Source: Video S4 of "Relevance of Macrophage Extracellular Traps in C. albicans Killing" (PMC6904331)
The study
The authors incubate mouse macrophages with the fungus Candida albicans (strain SC5314, grown beforehand as yeast) and study how the macrophages respond, including phagocytosis and the possible release of DNA outside the cell as extracellular traps.

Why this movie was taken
It is a closer, higher-magnification view of macrophages interacting with the fungus over time, to help judge what a DNA-dye signal means in this assay. The cells are primary mouse peritoneal macrophages (casein-elicited), filmed live with C. albicans. Grey is the transmitted-light image, showing both macrophages and fungus. Green is Sytox Green, a DNA dye kept out of cells with intact membranes; it marks DNA that is outside cells or in cells whose membrane is compromised. Single panel, 40× objective (400×). The printed clock (h:min:s) runs from 0 to about 4 h 19 min over 104 frames, so about 2.5 min per frame if evenly spaced. The fungus-to-macrophage ratio is not stated for this movie, and there is no scale bar.

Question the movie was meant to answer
What happens to the macrophages and the fungus over several hours of contact, and which macrophages, if any, become Sytox Green positive, and when?

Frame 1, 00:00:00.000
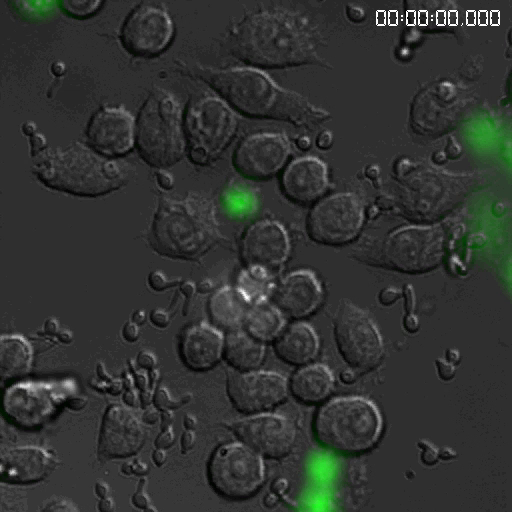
Casein-elicited peritoneal macrophages are meeting *Candida albicans* as it leaves the yeast state. Macrophages normally recognise cell-wall mannans and β-glucans through receptors such as Dectin-1, then wrap actin-driven membrane around the fungus and seal it into a phagosome that acidifies and fuses with lysosomes. *Candida* counters by growing hyphae, which can outgrow, stretch and pierce the phagosome, while the toxin candidalysin and macrophage pyroptosis can breach the host membrane. The experiment asks which macrophages then let in Sytox Green, and whether that DNA signal means released traps or simply dead cells.

The contest is already under way: many fungi carry buds or short germ tubes, so germination probably began before the clock started. Some macrophages are rounded and clustered, while others are spread with ruffled or spiky edges, as adherent, probing cells are. Several touch fungi, and a few contain round, yeast-sized bodies that may be ingested, though one focal plane cannot exclude yeast lying on top.

Nearly all macrophages exclude Sytox, so their membranes are intact. The few Sytox-positive patches are blurred and match no sharply focused macrophage; they are probably dead cells or free DNA out of focus, present from the start and therefore not evidence of a response filmed here.

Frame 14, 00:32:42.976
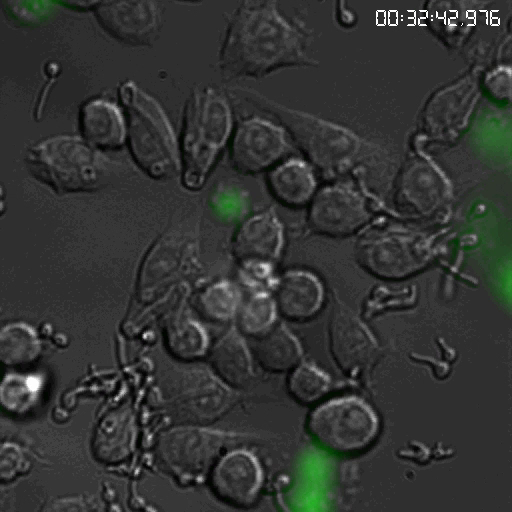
Both sides are advancing: *Candida* is committing to hyphal growth while macrophages converge on it. The lone germinated cell at upper left has roughly doubled its filament, as expected from polarised, actin-guided secretion at the tip, and the lower-left clump is becoming a tangle of filaments.

Within about 10 minutes, a spread macrophage left of the central cluster crawls onto neighbouring germinating fungi, and their outlines now lie within its footprint. This is probably uptake guided by soluble fungal cues and wall contact, though some filaments may only be covered. Two macrophages above it have become spindle-shaped with yeast-sized bodies at their ends, perhaps stretched by internal germ tubes, although migration could also elongate them. The refractile cell at far left extends, touches a fungus, retracts and extends again without capturing it, so contact alone does not guarantee ingestion.

No sharply focused macrophage has become Sytox-positive, so early contact and probable uptake have not permeabilised these cells. The original patches fade, probably through bleaching or focus drift.

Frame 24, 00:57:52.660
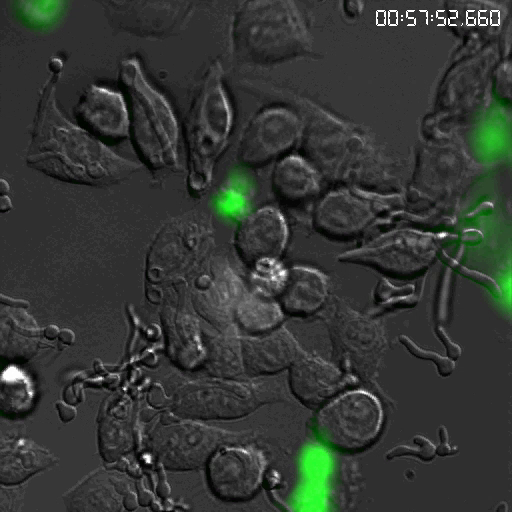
Macrophages are now capturing hyphae while the fungi keep growing, inside and outside them. The upper-left macrophage reaches the lone germinated cell by about 50 minutes and draws a thin sleeve of cytoplasm along its filament, leaving the mother yeast at the sleeve's end. This looks like tip-first uptake, in which actin-driven membrane probably zips along the wall; whether the phagosome has sealed is unclear.

Nearby, one spindle-shaped macrophage now shows a filament running along its length, strengthening the idea that a germ tube holds it stretched. The macrophage at right draws out a pointed tail as hyphae at its opposite end lengthen, so holding part of a fungus has not stopped its growth. Several rounded cells in the central cluster flatten, probably spreading as they adhere.

These macrophages still exclude Sytox, despite their distortion. The old out-of-focus patches have brightened in place, so focus or further dye binding explains their changes better than the bleaching I suggested.

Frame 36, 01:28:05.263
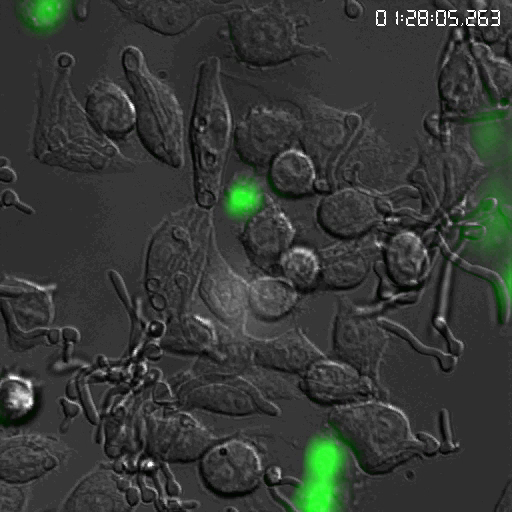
Capture and hyphal growth continue together, and the macrophages respond by reshaping rather than visibly dying. Below the central cluster, a round macrophage flattens between about 1:18 and 1:28 and spreads onto a neighbouring germinated fungus, covering part of it. The speed suggests rapid actin-driven protrusion and adhesion, but complete engulfment is not shown.

The fungus is not visibly stopped. A filament lengthens across a flat macrophage above the cluster, while the spindle-shaped macrophage nearby stretches further between its end yeasts, probably under load from internal growth. The upper-left macrophage broadens around its captured filament, but the mother yeast remains at its tip, so full internalisation looks slow or stalled.

The tailed macrophage at right loses its tail and becomes a compact oval between about 1:08 and 1:23. Adhesion loss, contraction or early injury could explain this. It still excludes Sytox, so rounding is not evidence of membrane rupture. The positive patches remain largely those present earlier.

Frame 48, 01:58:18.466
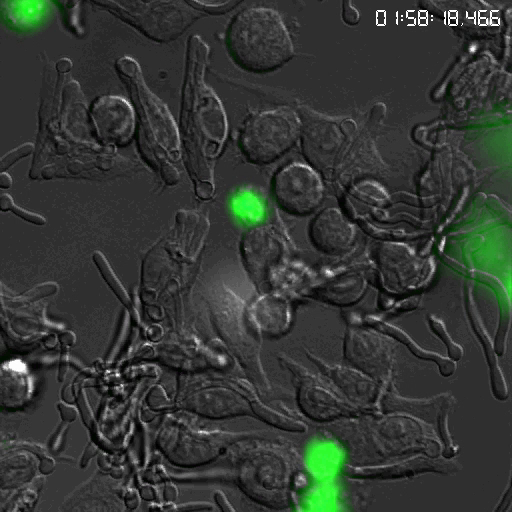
The macrophages keep remodelling while hyphae lengthen, and rounding here may have more than one meaning. In the central cluster, an oval macrophage touching hyphae elongates by about 1:48, and two smaller rounded bodies lie there by 1:53. The sequence resembles cytokinesis, since macrophages elsewhere can divide while carrying *Candida*, but without chromosome detail I cannot exclude pinching by hyphae or an overlapped cell coming into view. The spiky macrophage at top rounds and loses most of its protrusions between 1:53 and 1:58; mitotic rounding, loss of adhesion or early injury could all explain this.

A small neighbour in the cluster turns granular and irregular from about 1:43, probably ruffling or blebbing. In the spread macrophage left of the cluster, long filaments now line a narrowed, blunt end, probably because enclosed hyphae are pushing on it. Free germ tubes at the far left also lengthen.

No macrophage clearly becomes newly Sytox-positive; the central patch sharpens in place, so focus probably explains its brightening.

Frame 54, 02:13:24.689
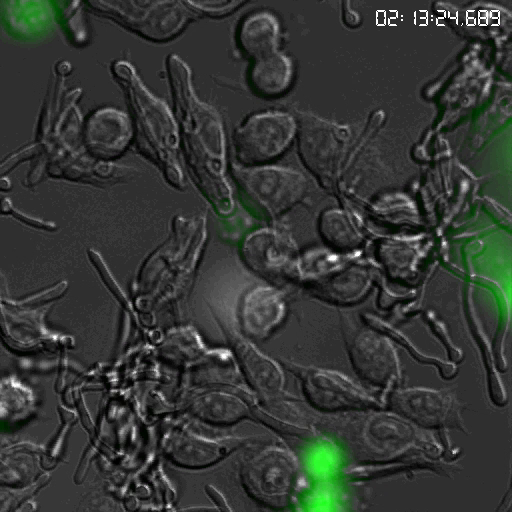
At least one macrophage is dividing amid the fungal challenge. The rounded cell at the top elongates by about 2:11 and is a furrowed pair by 2:13, the shape expected when an actomyosin ring drives cytokinesis. Its earlier rounding was therefore mitotic rather than injury, which makes division more plausible for the cluster pair too.

The central Sytox-positive DNA shifts toward neighbouring macrophages by about 2:03, then loses most of its brightness by 2:13 and becomes a faint, granular disc. Over the same minutes a round macrophage beside it flattens, and the spindle-shaped cell swings its yeast-bearing end into the same spot. The bottom Sytox patch and the sharpness of the cells stay steady, so whole-field defocus does not explain the loss. Neighbours may be flattening, dispersing or engulfing a dead cell's remains, with nuclease digestion possible, or the remains may have tipped out of the plane; uptake is not shown.

The granular cell in the cluster stretches toward the hyphae, its bright folds changing frame by frame, so active ruffling seems likelier than terminal blebbing. The upper-left macrophage narrows around its filaments, while a free germ tube beside it lengthens. No intact macrophage clearly gains Sytox.

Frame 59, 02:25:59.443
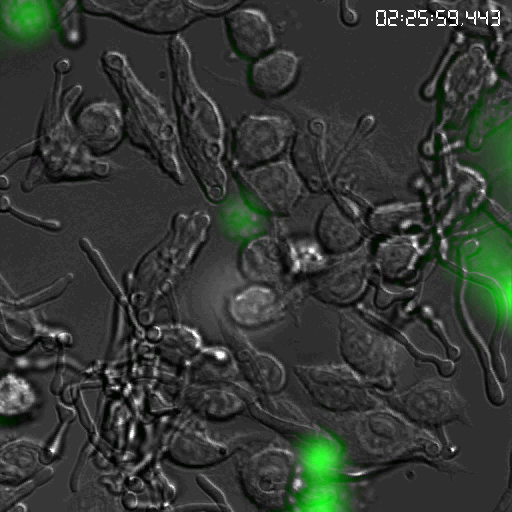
Cell division finishes while another macrophage lets go of hyphae, and both responses leave the membranes sealed. At the top, the furrowed pair resolves into two separate, angular daughters that still exclude Sytox, confirming that mitosis continues during the challenge. In the cluster, the granular macrophage withdraws its extension from the hyphae by about 2:18, then contracts into a compact, ruffled body between its neighbours. Actomyosin contraction and lost adhesion probably drive this; without Sytox entry, blebbing death is not established.

Macrophages are also rearranging the fungus. Above the cluster, a germinated cell swings its yeast end between about 2:18 and 2:23, probably pulled by the macrophage beneath. The domed macrophage among the right-hand hyphae drops to an elongated shape along the filaments by 2:21, either spreading on them or being stretched.

The central DNA regains only part of its signal, to about a third of its level at 2:03, as a broader, granular disc that stays put while the spindle-shaped macrophage shifts away. The partial recovery means some of the dimming was local focus or overlap, but the rest persists with the field still sharp. The remains may have flattened or settled out of plane, or lost DNA; neighbours' involvement is unproven.

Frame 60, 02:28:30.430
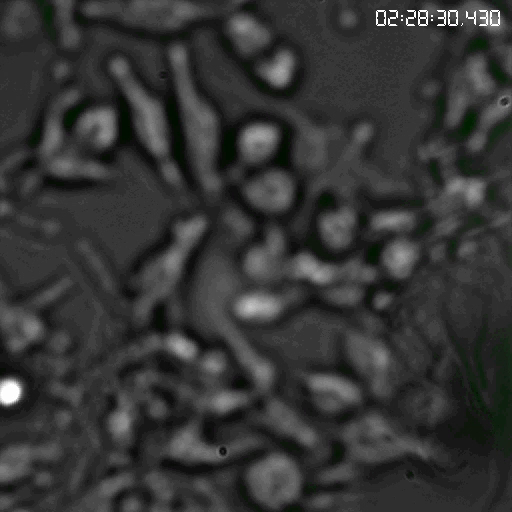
No biological change can be established over these two and a half minutes, because the whole field drops out of focus. The macrophages remain where they were: the two spindle-shaped cells still lie side by side, the recent daughters at the top are still a separate pair, and the flat cells at lower right keep their arrangement. Their apparent rounding and brightening is therefore not evidence of contraction or death, and fine hyphae fading from view are not evidence of fungal killing.

Sytox-positive DNA nearly vanishes from widely separated patches at once. Nuclease digestion or uptake by neighbours would be unlikely to remove it so synchronously, so lost focus or signal detection is the better explanation, supporting my earlier reading of the patches' fluctuations. For this moment, lack of Sytox cannot be taken as proof of intact membranes.

A streaky veil with weak Sytox signal appears over the long hyphae at right. It could be drifting hyphae or cell remains in another plane; its fibrous look alone does not identify an extracellular trap.

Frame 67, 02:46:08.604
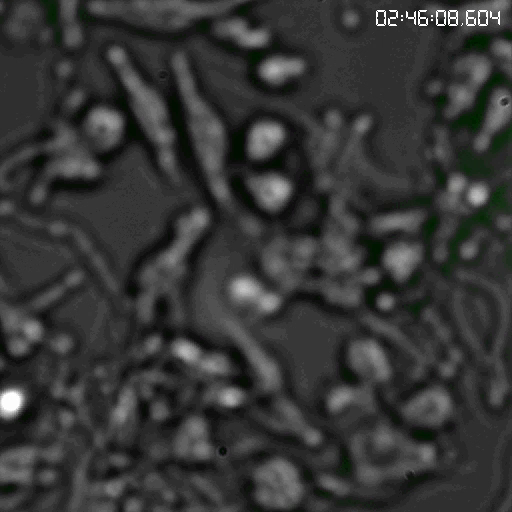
Macrophages are remodelling around hyphae, mostly by contracting and re-spreading, while *Candida* filaments stay intact. In the cluster, the rounded macrophage beside the hyphae loses its separate outline by about 2:33 and merges into a lobed mass of cells and fungus. It has probably flattened onto its neighbours, although lysis cannot be excluded at this focus. The compact macrophage next to it bends and becomes two-lobed by 2:33, but its lobes keep changing without clearly separating. This fits ruffling, blebbing or pressure from fungus better than completed division.

Below, one macrophage retracts its long tail and becomes compact by about 2:36, probably through actomyosin contraction as adhesion is lost. Of the two daughters at the top, the upper one elongates after about 2:36, suggesting that it is re-adhering and polarising, while the lower one changes between lobed, round and short oval shapes.

The streaky veil leaves the long looped hyphae by 2:31, but similar streaks sweep over the cluster and right-hand cells at about 2:38 and again over the cluster at 2:43, clearing each time within one frame. This is drifting material, not a stable trap. Only weak, diffuse Sytox signal remains around fungi and cells at right; it outlines no nucleus, and poor focus still limits viability judgements.

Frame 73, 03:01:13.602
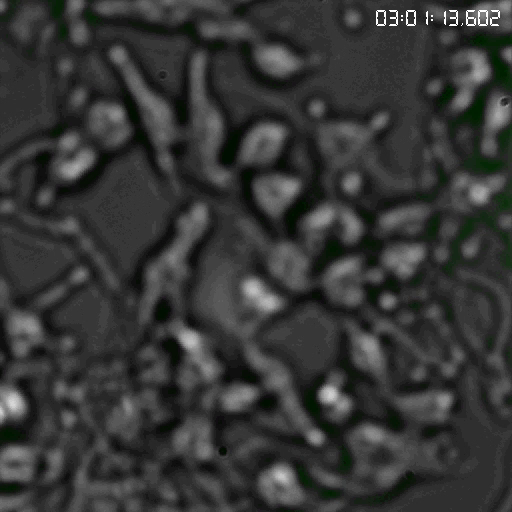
The macrophages are pulling apart and re-spreading, so the lobed mass in the central cluster was not a lysed one. By about 2:53 it has resolved into distinct cells with clear outlines, probably as contraction breaks weak contacts and cells round off one another, making my earlier concern about lysis unlikely. The uppermost part is a bilobed body at 2:53, a bright body beside a curved one at 2:56, then an arch with two limbs. It is probably the granular and rounded macrophages that already lay side by side there at 2:26, so a new division need not be invoked.

Just above, another macrophage broadens into a polygon with yeast-sized bodies at its corners, perhaps stretched between them. The right-hand spindle cell shortens and hooks at its lower end by 2:56, suggesting lost adhesion there. The upper of the two daughters keeps lengthening thinly, supporting re-adhesion, while its sister stays lemon-shaped.

Beside the old bottom Sytox patch, a rounded macrophage that was broad at 2:59 suddenly contracts and brightens at 3:01, losing about a third of its footprint in one frame interval. Detachment or early death could explain this. Sytox signal remains a faint haze with no nucleus lit, but at this focus that cannot show that membranes are intact.

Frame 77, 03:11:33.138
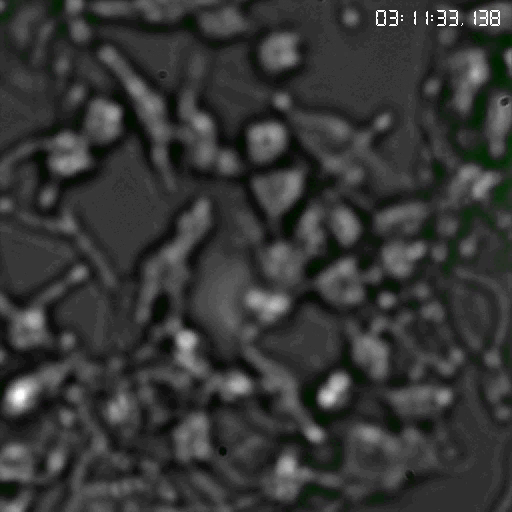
Most macrophages are still motile and pulling on the fungus, but one at the bottom is collapsing. Beside the old Sytox patch, the rounded macrophage that began contracting shrinks to half its former footprint by 3:04 and becomes a bright, compact body, then an irregular, lobed one by 3:11. So abrupt and deep a contraction suggests death, probably apoptotic or after injury, rather than simple detachment; Sytox entry cannot be judged at this focus.

Beside the lower-left hyphal tangle, another rounded macrophage elongates by about 3:04, then moves inward and sends a long process along the tangle's edge by 3:11, probably by actin-driven protrusion toward fungal cues. The polygonal macrophage above the cluster stretches as one corner yeast moves outward. That displacement seems too fast for hyphal growth alone, so macrophage pulling or crawling probably contributes.

The arch-shaped pair separates into a small round cell and an oval one by 3:06, and the small cell then re-elongates, supporting two cells that had been pressed together. The right-hand spindle cell gathers its cytoplasm toward its middle, leaving its upper end faint. The lemon-shaped macrophage at the top rounds up. It is the lower daughter of the division at 2:13, so another mitosis within an hour is most unlikely and weakened adhesion fits better.

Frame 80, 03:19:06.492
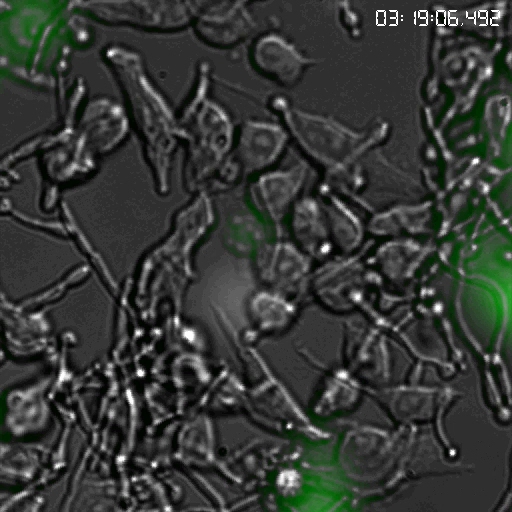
Most macrophages are still alive and re-spreading around a dense, intact hyphal network, but the collapsed one at the bottom now looks dead. With focus restored, its site holds a bright granular clump with no cell outline or nucleus and scattered granules around it. The clump lies at the edge of the old Sytox patch, whose blurred glow reaches it, so its own dye uptake cannot be separated.

By the lower-left tangle, one macrophage withdraws its process between 3:14 and 3:16, becomes lobed, then looks broad with rounded inclusions; contraction and weak adhesion probably drive this failed extension. The lower daughter at the top becomes angular by 3:16, then teardrop-shaped with a thin spike, as a partly detached cell would. The right-hand spindle cell still reaches its upper tip, so my earlier reading of lost adhesion there was probably a focus error. The former arch is two cells with separate outlines, one granular and one smooth.

Sytox-positive DNA reappears at the upper-left, central, right-hand and bottom sites seen at 2:26, which argues against its clearance and gives no new site of death. No fibres identify traps. The bottom patch is less than half as bright as before, so the plane has changed and a faintly positive nucleus could be missed.

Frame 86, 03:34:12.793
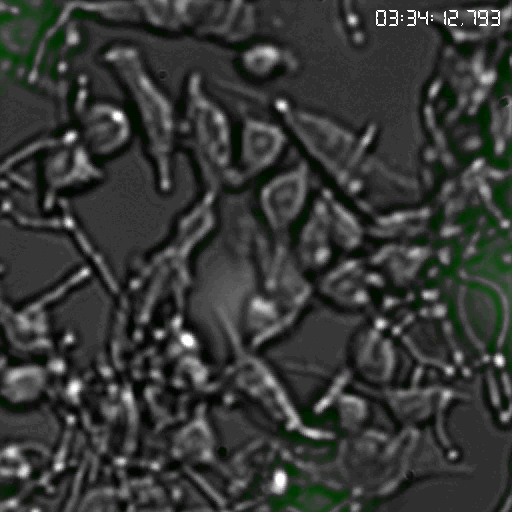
The macrophages are still cycling between protrusion, contraction and re-spreading, while the hyphal network stays intact. Beside the lower-left tangle, one macrophage pushes toward the hyphae at about 3:21, pulls back by 3:24, then broadens toward them again by 3:26 without a lasting capture. This fits repeated actin-driven probing that fails to anchor, perhaps because a stiff tangle is too large to enclose. At the base of the central cluster, a rounded macrophage gradually spreads into a broader, angular cell, so its compact state was reversible rather than terminal. Near the lower-right hyphae, another contracts to a small body beside a short filament, which looks more exposed, suggesting partial release.

The lower daughter at the top loses its spike but stays rounded, so it has not yet re-spread more than an hour after the division. At the bottom, the collapsed macrophage remains a granular clump with no sign of recovery, which strengthens the case that it died.

The Sytox-positive patches hold their positions and strength through 3:31, then dim together at 3:34 as focus fails again, so this is not DNA clearance. No individual macrophage clearly turned positive while focus was good.

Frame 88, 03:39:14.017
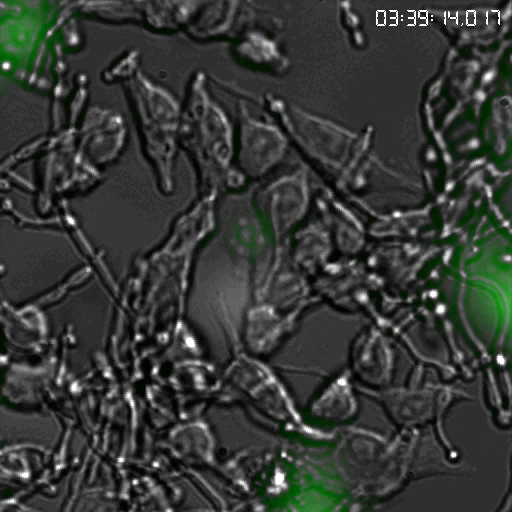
A macrophage near the lower-right hyphae regains its hold on the short filament that had looked exposed. By 3:36 its small body has broadened over the filament, and by 3:39 it is a compact, triangular cell with a bright point at its apex. The partial release I suggested was therefore brief or only apparent. Covering the filament within one frame interval fits rapid actin-driven spreading, although sealed uptake cannot be confirmed.

The fungus is still growing while held. Above the cluster, the polygonal macrophage keeps its shape between its corner yeasts, but the outermost yeast puts out a small new bud or germ tube by 3:36, so capture has not arrested it. The detached-looking daughter at the top lengthens, then becomes irregular and knobbly. Ruffling or blebbing could explain this; it still excludes Sytox.

With focus recovering, Sytox-positive DNA reappears at the same sites. The central signal is a faint, granular disc roughly the size of a nucleus, more like the remains of a dead cell than spread trap fibres. Well-focused macrophages around it remain negative, so their membranes appear sealed despite hours of hyphal contact.

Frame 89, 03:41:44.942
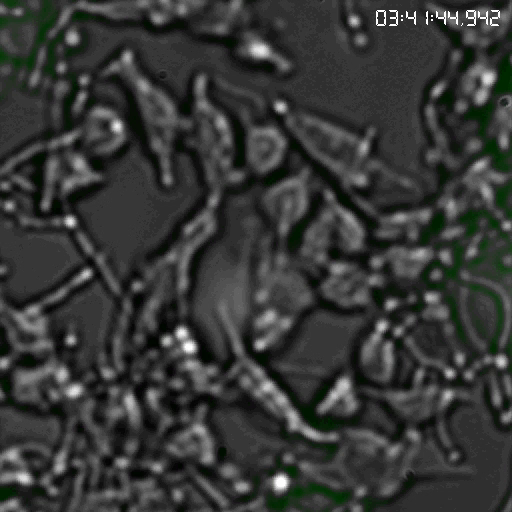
The macrophages and fungi show no change that can be confirmed over these two and a half minutes, because focus has slipped again. The spindle-shaped cells, the polygonal macrophage and the triangular cell by the lower-right hyphae all keep their places, and the looped hyphae at right remain unbroken, so neither side has visibly collapsed.

One macrophage, between the spindle-shaped and polygonal cells, does look smaller and rounder, while its neighbours roughly keep their outlines. It may be pulling in its thin edges by actomyosin contraction, but such edges are also the first thing defocus hides. At the upper left, the rounded macrophage and the filament-bearing one beside it are two separate cells that have been neighbours since the start, so the gap between them is not a cell splitting.

Sytox-positive DNA dims at every site together, including the granular central disc. Nucleases or engulfment would not be expected to remove separate deposits so synchronously, so the remains are probably still there, and dark macrophages cannot be called intact at this moment.

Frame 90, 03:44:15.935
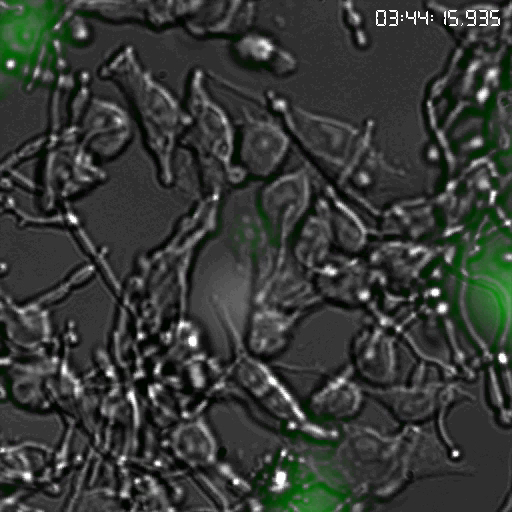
Macrophages are still holding hyphae without visible membrane failure, and most of the apparent change here comes from focus returning. The cell between the spindle-shaped and polygonal macrophages is broad and angular again, with a nucleus-like disc inside, so the contraction I suggested was probably only hidden thin edges. At the upper left, the rounded macrophage lies against its filament-bearing neighbour and a curved filament runs across or inside it, so both cells are engaged with the fungus.

The small triangular macrophage near the lower-right hyphae is really a rounded body with the short filament along its upper edge and one end projecting. It is gripping the filament rather than having clearly enclosed it. Just above, a rounded macrophage appears to contain rod-like fungal segments, yet it excludes Sytox, so probable uptake has not permeabilised it.

Sytox-positive DNA returns at its old sites, strongest as broad blurs behind the looped hyphae and at the bottom, with the central disc faint and granular. This supports persistent remains in other planes rather than new deaths or clearance; no fibres identify traps.

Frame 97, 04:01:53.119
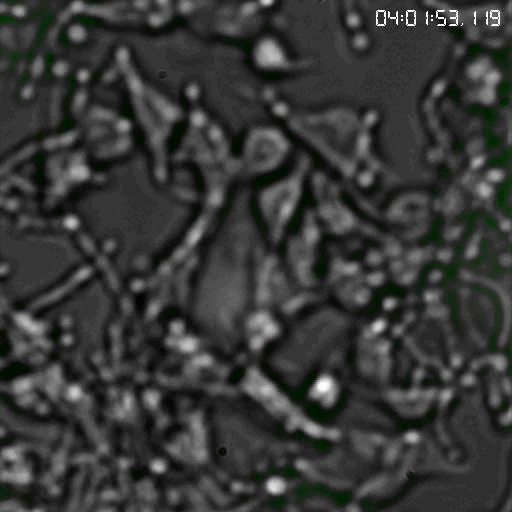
Macrophages are still alternating between anchored and rounded states as they pull on fungus. At the base of the cluster, the macrophage that had spread becomes round again by 3:46 and stays so through 3:59, so that spreading did not last. The small macrophage gripping the short filament near the lower-right hyphae follows, contracting to a compact body by 3:59, while focus is still good; actomyosin contraction with weakened adhesion is likely, though early injury is possible. The lower daughter at the top rounds by about 3:49 but keeps a thin spike, and having divided at 2:13 it is most likely poorly attached rather than mitotic.

The right-hand spindle cell bends between about 3:51 and 3:59, bringing its lower end against the tip of the hypha-lined macrophage below. Crawling or tension from enclosed hyphae could do this; fusion is not shown. Above the cluster, the new outgrowth on the polygonal macrophage's corner yeast enlarges, so the fungus keeps growing beside a Sytox-negative cell.

None of these cells gains Sytox through 3:59. The abrupt loss of every Sytox-positive patch at 4:01 coincides with severe defocus, so neither DNA clearance nor membrane integrity can be judged then.

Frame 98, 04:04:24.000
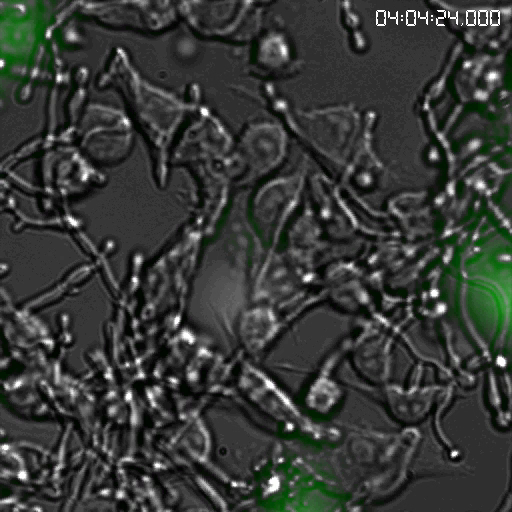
Most macrophages have kept their membranes sealed after four hours with hyphae, and with focus restored their lack of Sytox is informative again. The compact macrophage near the lower-right hyphae excludes the dye and still has the short filament projecting from it like a stalk. It has therefore contracted without letting go, which makes the early injury I raised less likely. The macrophage at the base of the cluster stays round and Sytox-negative, while its stretched neighbours remain anchored along filaments. The hyphal network is long and unbroken, so holding parts of it has not visibly damaged the fungus.

Sytox-positive DNA returns at the upper left, behind the looped hyphae and at the bottom, so its loss at 4:01 was defocus rather than clearance. The bottom patch overlaps coarse, granular material, the remnant of the macrophage that collapsed from about 3:01. The patch itself is older than that collapse, so it belongs at least partly to another dead cell, and whether the collapsed macrophage also stains cannot be separated from the glow. No fibres identify a trap. The central DNA remains very faint.

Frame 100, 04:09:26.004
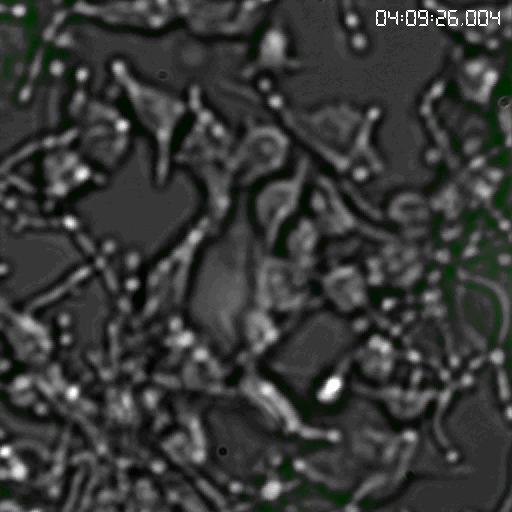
Macrophages near the lower-right hyphae are still working on the fungus with sealed membranes, at least up to 4:06, when focus still holds. The compact cell on the short filament changes from a round body on a stalk to a wedge whose cytoplasm flares up along the filament, probably an actin-driven cup climbing the wall. Its contraction was therefore reversible, further weakening the early injury I raised. Just above, a hypha-bound macrophage broadens, while the crossed filaments between it and the next macrophage shift and bend. Cell traction probably contributes, since growth at the tips would not readily displace existing segments.

None of these cells has gained Sytox by 4:06, and the positive remains keep their old sites. By 4:09 defocus dims all the Sytox signal and turns the wedge-shaped cell into a bright, compact spot, so neither rounding, death nor DNA clearance can be inferred from that moment. The main hyphal framework persists.

